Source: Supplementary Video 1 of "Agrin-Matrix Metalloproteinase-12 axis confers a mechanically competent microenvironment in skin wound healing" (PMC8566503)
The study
The authors ask what Agrin, a matrix proteoglycan, does in skin repair. They use mouse wounds, skin explants and cultured skin cells, knocking Agrin down with siRNA or adding a recombinant fragment, and measure cell migration and mechanics.

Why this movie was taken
It is the control for the collective migration experiments. HaCaT cells (a human keratinocyte line) treated with control siRNA were grown around a hydrogel block on a soft, fibronectin-coated silicone film; removing the block leaves a cell-free gap. Single panel: phase contrast in grey, no fluorescent marker shown. Green arrows are local velocity vectors from particle image velocimetry (PIV); direction and length show direction and speed of motion. Methods give 10 min intervals over 24 h with a 20x objective, but no clock is printed. Axes are labelled in µm, but the printed values make the cells implausibly large, so treat the scale with caution.

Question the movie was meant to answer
How do control keratinocytes in a sheet move after a gap is opened, and how are speed and direction distributed across the field?

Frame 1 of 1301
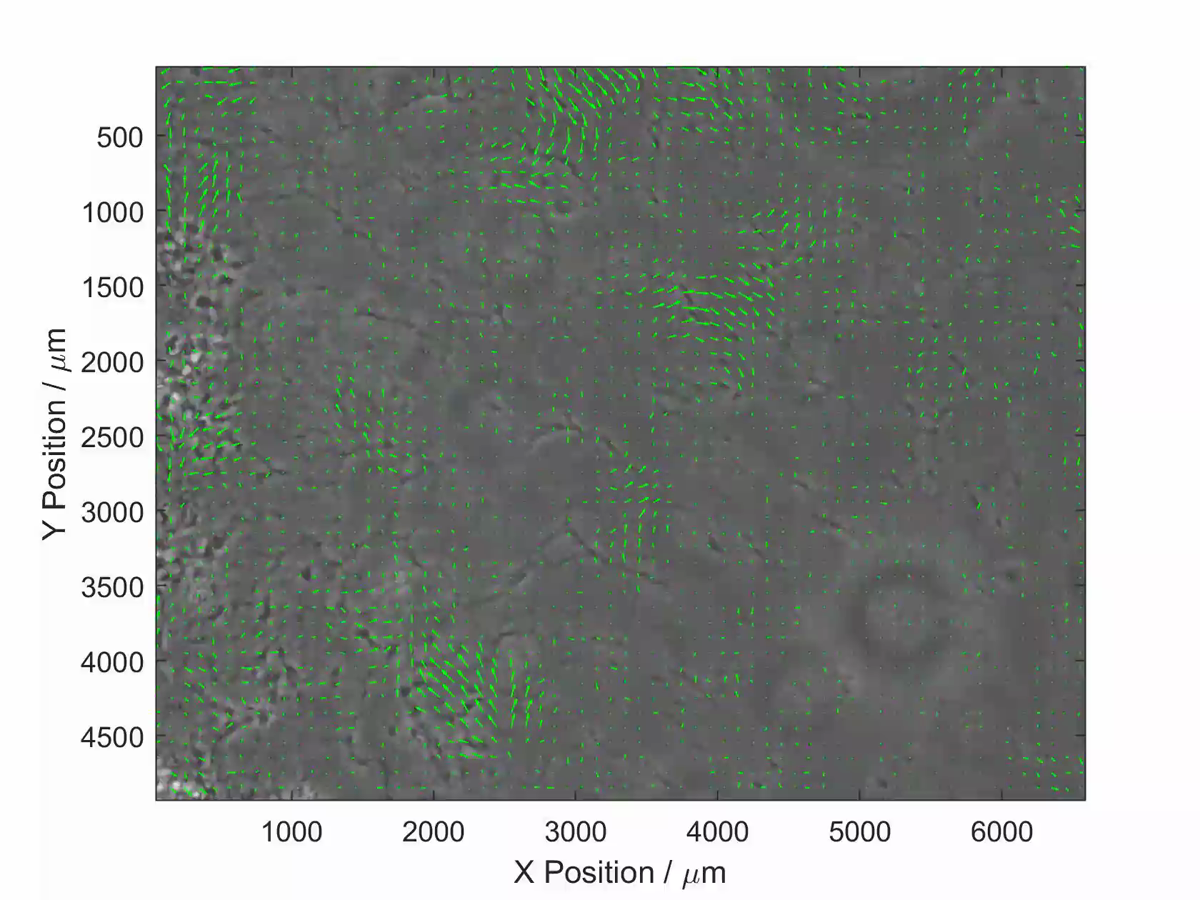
Human keratinocytes (HaCaT) heal a gap as a connected sheet. Integrins grip the fibronectin beneath them, actin-driven lamellipodia pull forward at the free edge, actomyosin contracts the cell bodies, and E-cadherin junctions and desmosomes pass the tension from cell to cell, so that in other epithelial sheets rows behind the margin are drawn along. On soft silicone this pulling can also deform the substrate. These cells received control siRNA, so they should keep their normal Agrin, and the movie sets the baseline for how far motion is coordinated behind the front.

At this moment the sheet does not yet move as one. Tightly packed, phase-bright cells crowd the left margin, with thinner or more scattered material beside them; the flat expanse beyond is probably mostly the opened gap, although very spread cells would give equally little contrast. Velocity is patchy: small groups of neighbouring vectors agree and even curve together, but separate groups point in different directions and most of the field is nearly still. Several fast patches lie over the flat region, away from the dense cells, so they may report film being strained or poor PIV tracking rather than migration. The faint curved lines there could be traction wrinkles or thin cell edges. A single frame cannot show whether the front is advancing.

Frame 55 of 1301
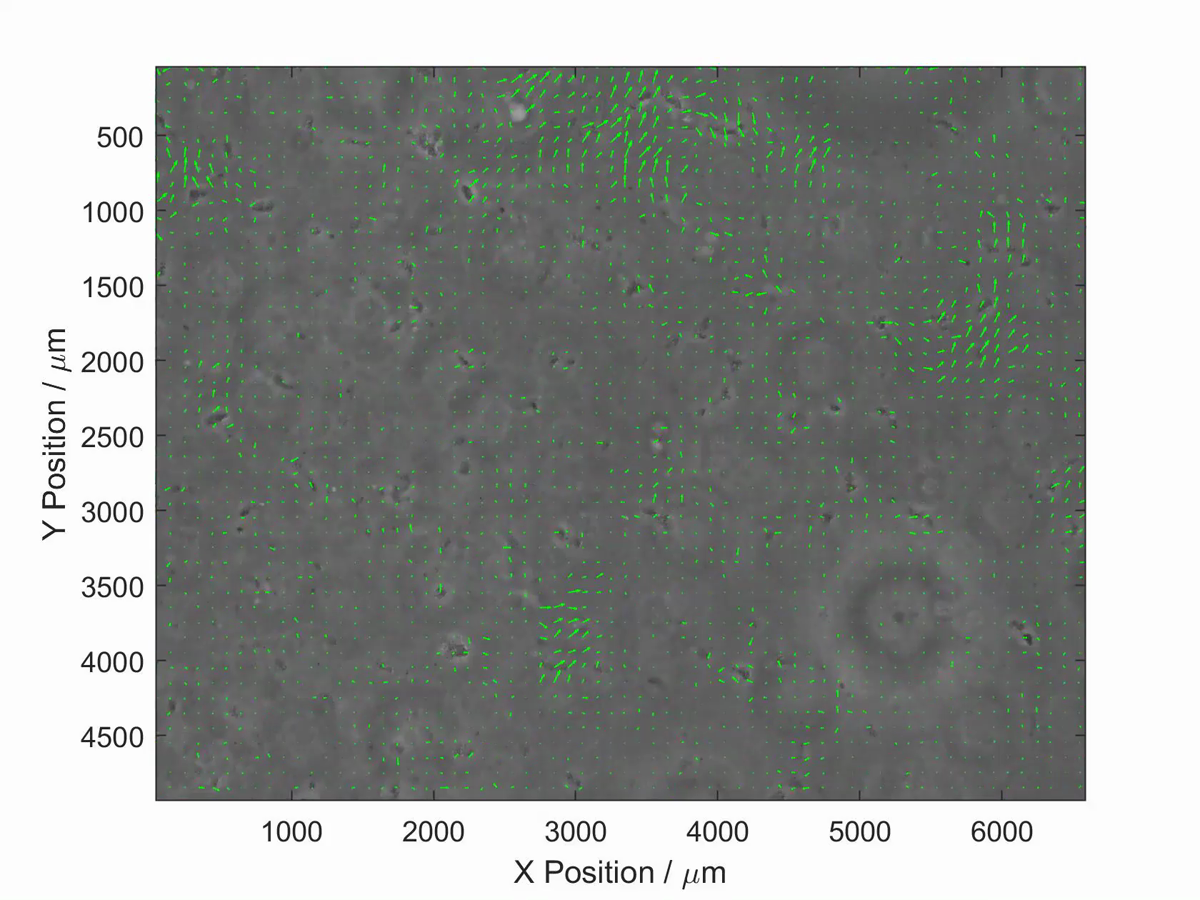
The keratinocytes give no usable record of migration in this interval, because it holds only two further images, one of them frozen for most of the time. The field therefore does not stay unchanged biologically; it is simply not sampled. The dense, phase-bright cells that crowded the left margin vanish in a single image step, with no retreat or spreading between. The out-of-focus rings from the optics stay in place while the sharp texture everywhere else is replaced, so a shift to another focal plane is the likeliest cause. Detachment of a whole cohesive sheet in one step is unlikely, although a different field cannot be excluded.

What remains is flat, low-contrast ground with scattered small refractile bodies, perhaps debris or rounded cells above or below the sheet. Neighbouring vectors agree only in local patches, the largest near the upper edge, and most of the field is nearly still. These patches lie where no cell outlines are in focus, so they probably reflect PIV mismatch and say little about junction-coupled movement.

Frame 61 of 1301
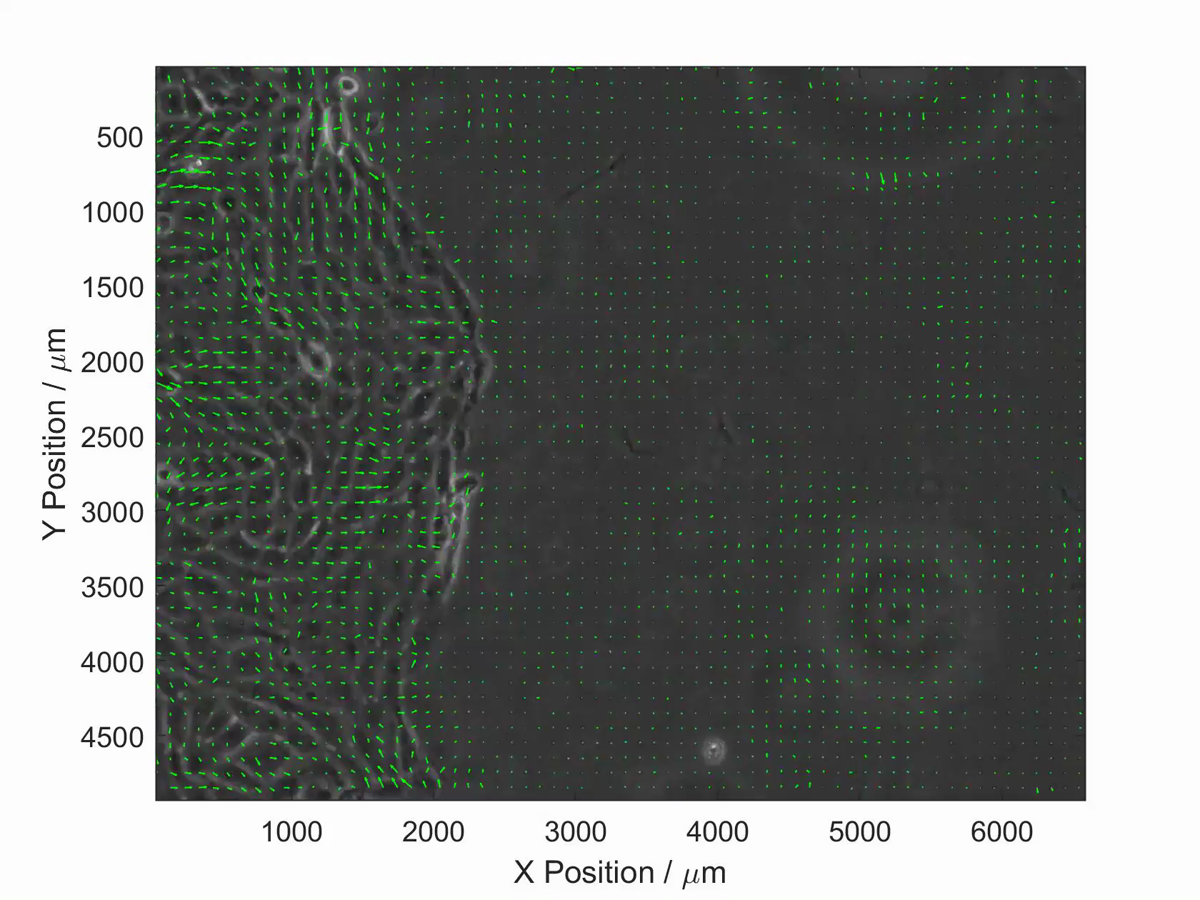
The keratinocytes now appear as a cohesive sheet with a free edge facing open substrate, and motion is concentrated within the sheet. It replaces the flat field within a few frames at most, far too fast for crawling cells, so this is probably a change of field, focus or sequence, not an advance.

Many of the longer vectors lie well behind the margin and run roughly across it, with neighbours agreeing over several cell widths; others turn or run along the edge. Movement is therefore not confined to leader cells. Cells behind probably pull or push one another through adherens junctions while gripping fibronectin, but one frame cannot separate these. Near the bulging margin, long ridges follow the edge: stretched cells, perhaps under tangential actomyosin tension, or wrinkles in the compressed film.

Vectors over the gap are mostly tiny, which makes the earlier fast patches on flat ground less likely to have been sheet migration, although PIV has little texture to track there.

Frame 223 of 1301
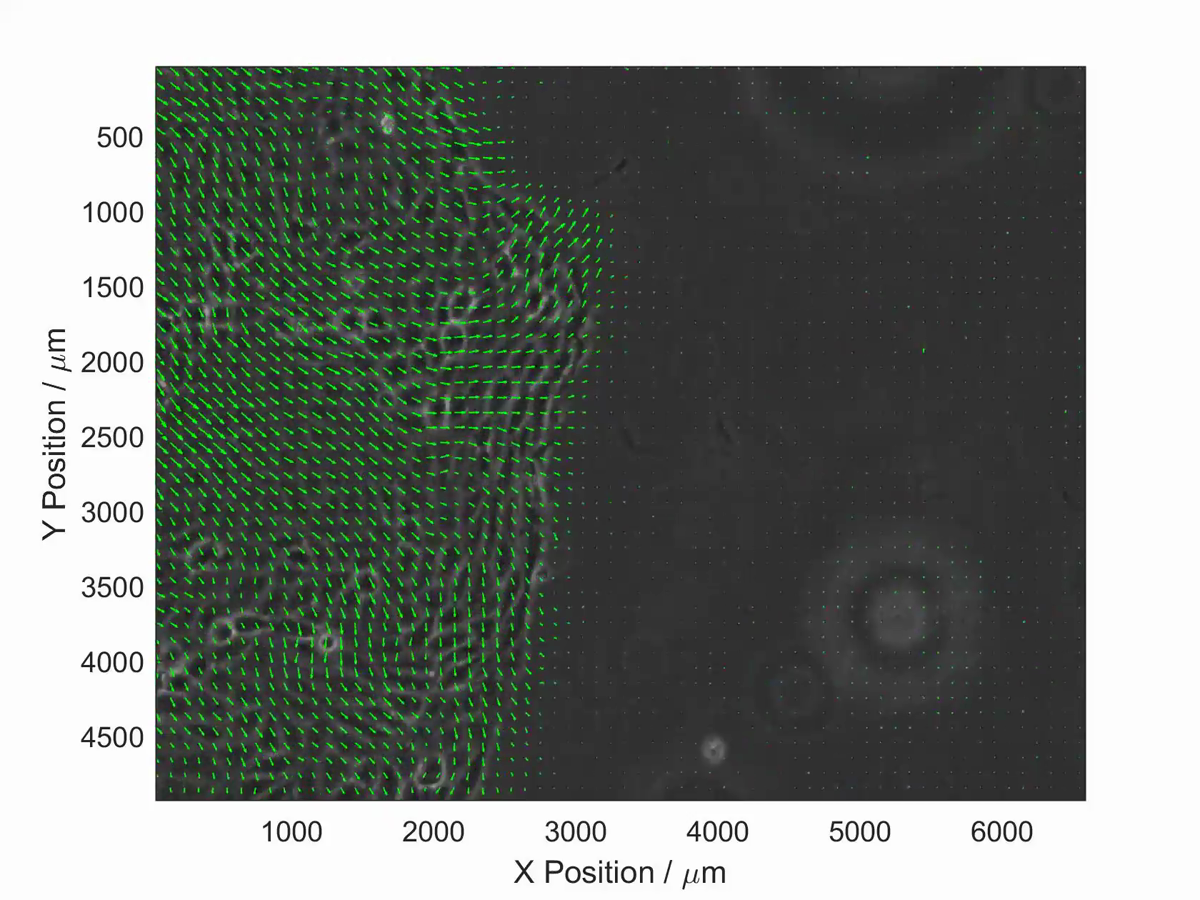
The keratinocytes shift from patchy motion to coordinated flow, and the sheet begins to invade the gap. Local streams merge into one field spanning many cell widths, and speed rises about fivefold, to roughly a third of a cell diameter per time step. Cells deep in one lower corner join last. The margin creeps at first and then advances faster, most clearly at the upper bulge.

The flow does not start with leaders. Through the middle of the interval, cells five or more rows back move toward the gap about twice as fast as those at the rim. Front traction alone should give the opposite gradient, so self-propelled cells that align with their neighbours, or pushing from behind, probably drive this phase. HaCaT sheets without any wound edge can also start long-range flow [PMC6131553].

Interior cells move obliquely, partly along the wound, whereas cells at mid-margin head straight into the gap and those at the bulge fan outward, probably because a free edge lets them extend protrusions. The ridges behind the margin enclose dark cell bodies and stop at the sheet edge, so they are rows of cells elongated along the wound, probably squeezed by the faster cells behind or held under tangential tension.

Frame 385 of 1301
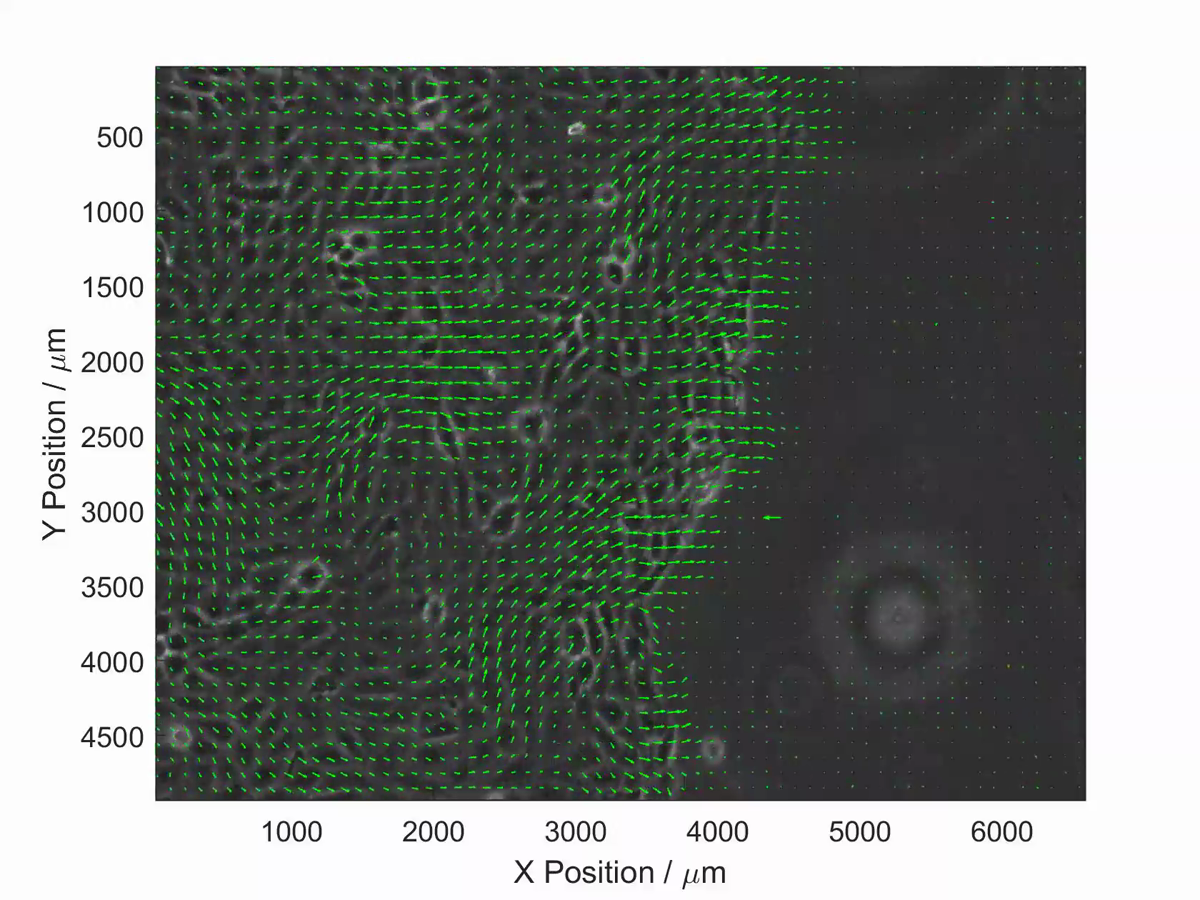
The keratinocyte sheet now invades the gap along the whole visible margin, and its flow turns from sliding partly along the wound to heading mostly into it. Speed peaks early in the interval and falls by about a third by its end. The gradient also reverses: rim cells, which earlier lagged the interior, now move faster than cells ten or more rows back, as expected once traction at the free edge dominates.

A refractile cell or body carried in the upper sheet records the turn: it first drifts obliquely, then straight toward the gap, then slightly upward. It travels about as far forward as the mid-margin, so cells behind the upper front keep pace. Traction transmitted through junctions and alignment with neighbours probably steer them.

The bulge leads, then fast streams appear at the upper edge and lower corner, and the lagging middle-to-lower margin follows, partly evening out the front. Deep interior coherence meanwhile breaks into smaller, differently oriented streams, so long-range alignment was transient.

The narrow cells along the margin give way to more compact ones over much of its length, so they probably relax or rearrange as the edge moves ahead of them.

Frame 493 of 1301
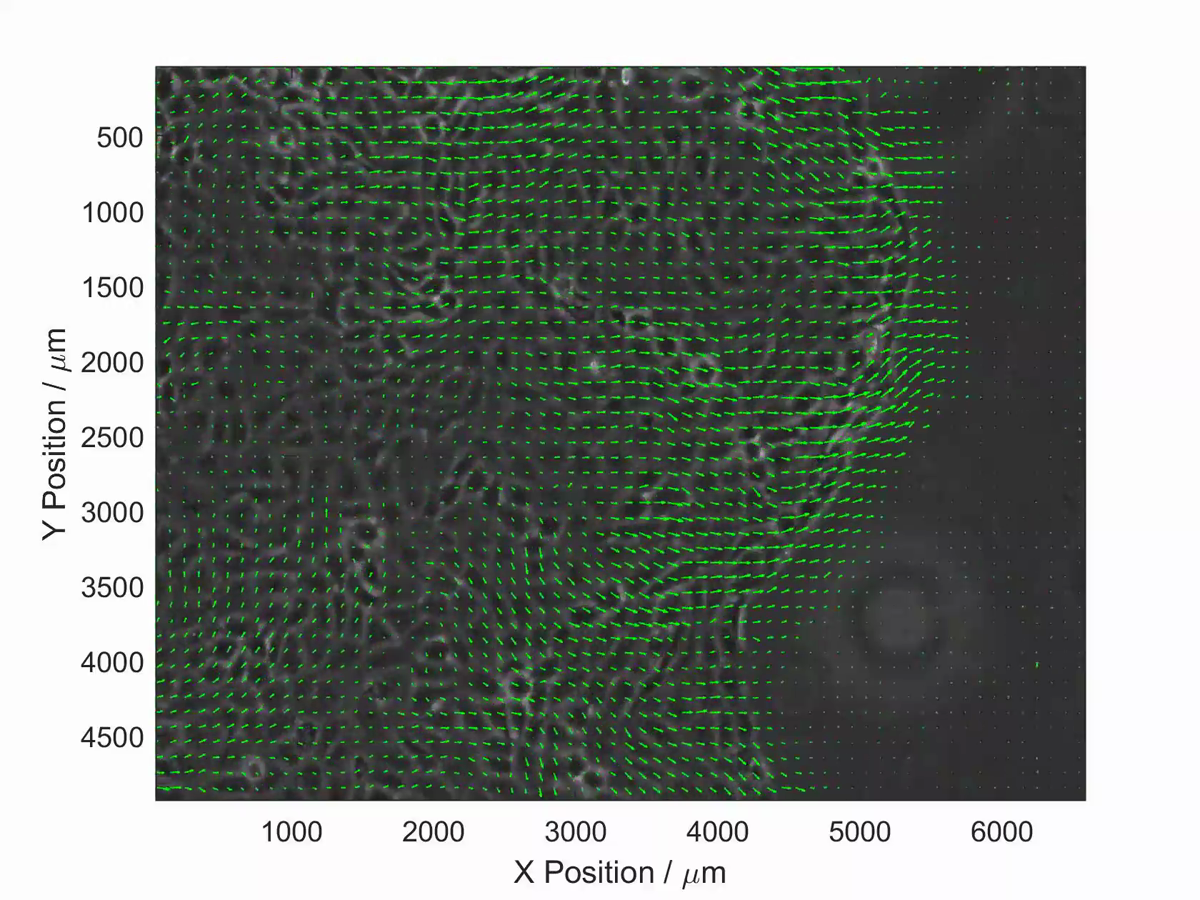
The keratinocyte front advances in a burst, led by a broad arc of cells rather than a single finger. Motion first slackens over much of the sheet, then a wide band behind the upper and middle margin speeds up together, several cells deep, and the bulge grows. Such a band probably reflects traction at the edge passed back through cadherin junctions. Streams on the bulge's flanks lean toward it, while cells lower down veer away along the wound.

The front now outruns the sheet behind it: the refractile body moves much less than the bulge, and much of the deep interior is slow. Earlier I said rear cells kept pace; here the tissue between probably stretches, which fits the flatter, wider-spaced cells behind the arc, though that body may be loosely attached. Thin outlines along the rim suggest cells stretched under tangential tension.

The lower margin reaches a body that had sat still on the substrate and carries it forward, independent evidence of real invasion.

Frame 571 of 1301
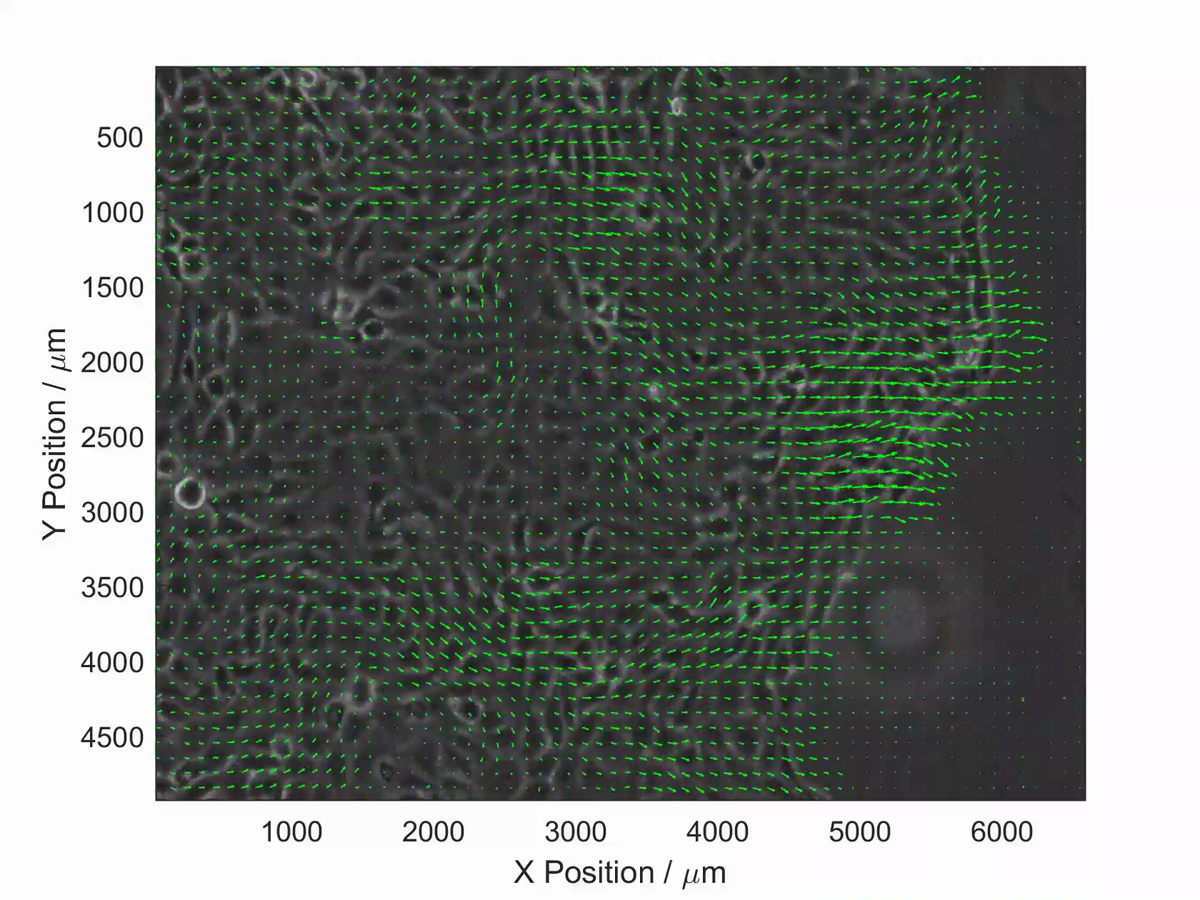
The keratinocytes keep invading by passing fast motion along the margin instead of accelerating everywhere at once. Flow first slackens and fans outward at the upper bulge, then the bulge's upper flank streams obliquely toward its tip, and finally a band several cells deep on the lower flank surges into the gap while the upper rim slows. This handover probably reflects tension spreading through cadherin junctions and recruiting neighbours to polarise, although independent bursts at each site would look similar. It partly fills in the lower flank and shifts the leading point down the margin; the lowest margin still lags.

The refractile body behind the front travels roughly two-thirds as far as the bulge, so the rear follows more closely than in the last interval, though the deep centre stays slow.

The upper rim straightens into a thin, smooth outline, consistent with edge cells stretched by tangential actomyosin tension, perhaps a cable, which phase contrast cannot confirm. A bright, round cell persists deep in the sheet, possibly mitotic or detaching.

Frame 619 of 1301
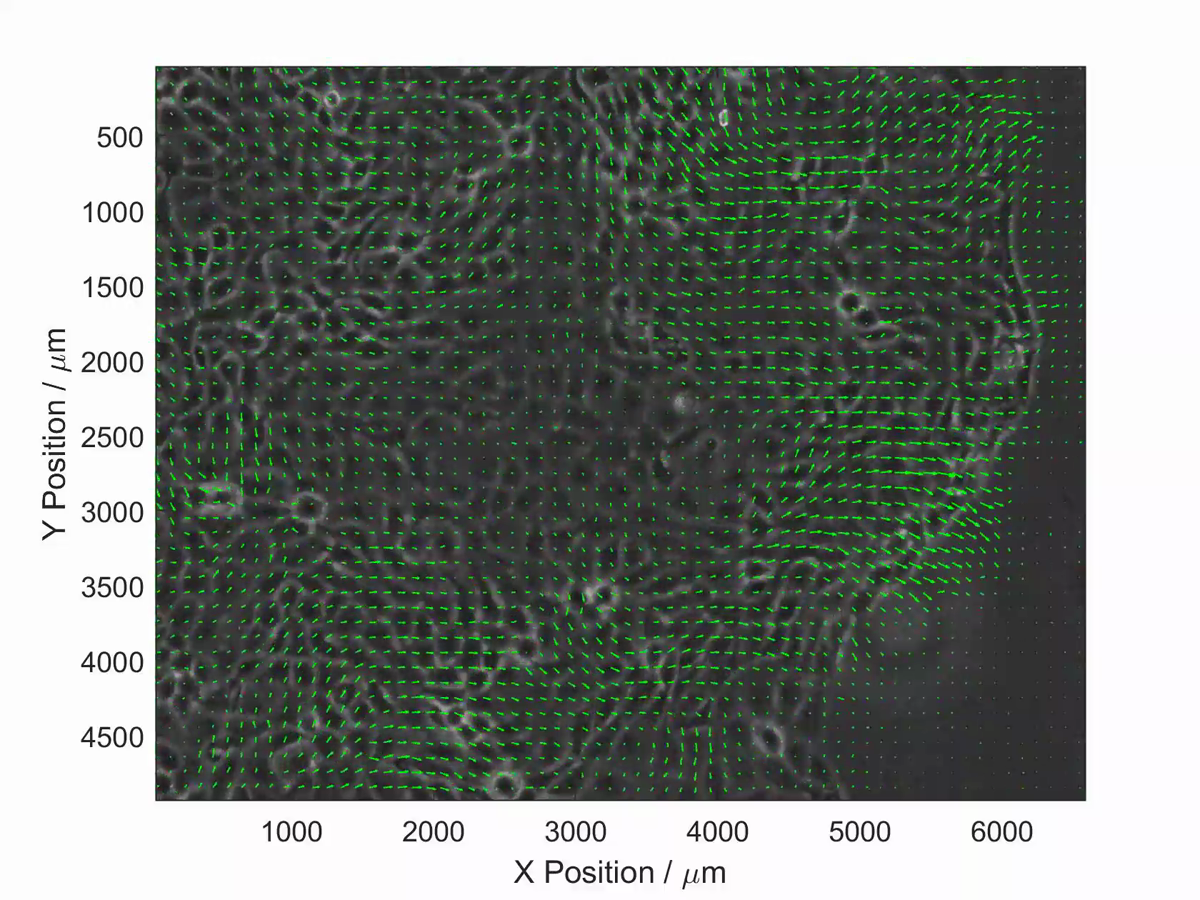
The keratinocytes keep widening the bulge by shifting their fastest movement down its lower flank. The surge first broadens to include the tip, then moves lower and turns obliquely outward, while a separate stream speeds up in the upper sheet. The lower flank gains more ground than the tip, rounding the front. Motion then spreads like a fan, roughly perpendicular to the local edge, as expected if edge cells crawl toward free space and steer their neighbours through junctions; pressure from behind could give a similar pattern. The lowest margin still lags.

The refractile body advances about as far as the tip, so the upper sheet now follows without obvious further stretching. Cells along the lower flank form narrow outlines parallel to the edge, probably under tangential tension.

The bright, round deep cell does not stay round: it loses its bright rim, flattens with a ragged outline, and at the end a wider, doublet-like bright body appears at the same place. Division followed by re-rounding, a failed division or early death would all fit. Another cell rounds up behind the bulge, perhaps entering mitosis.

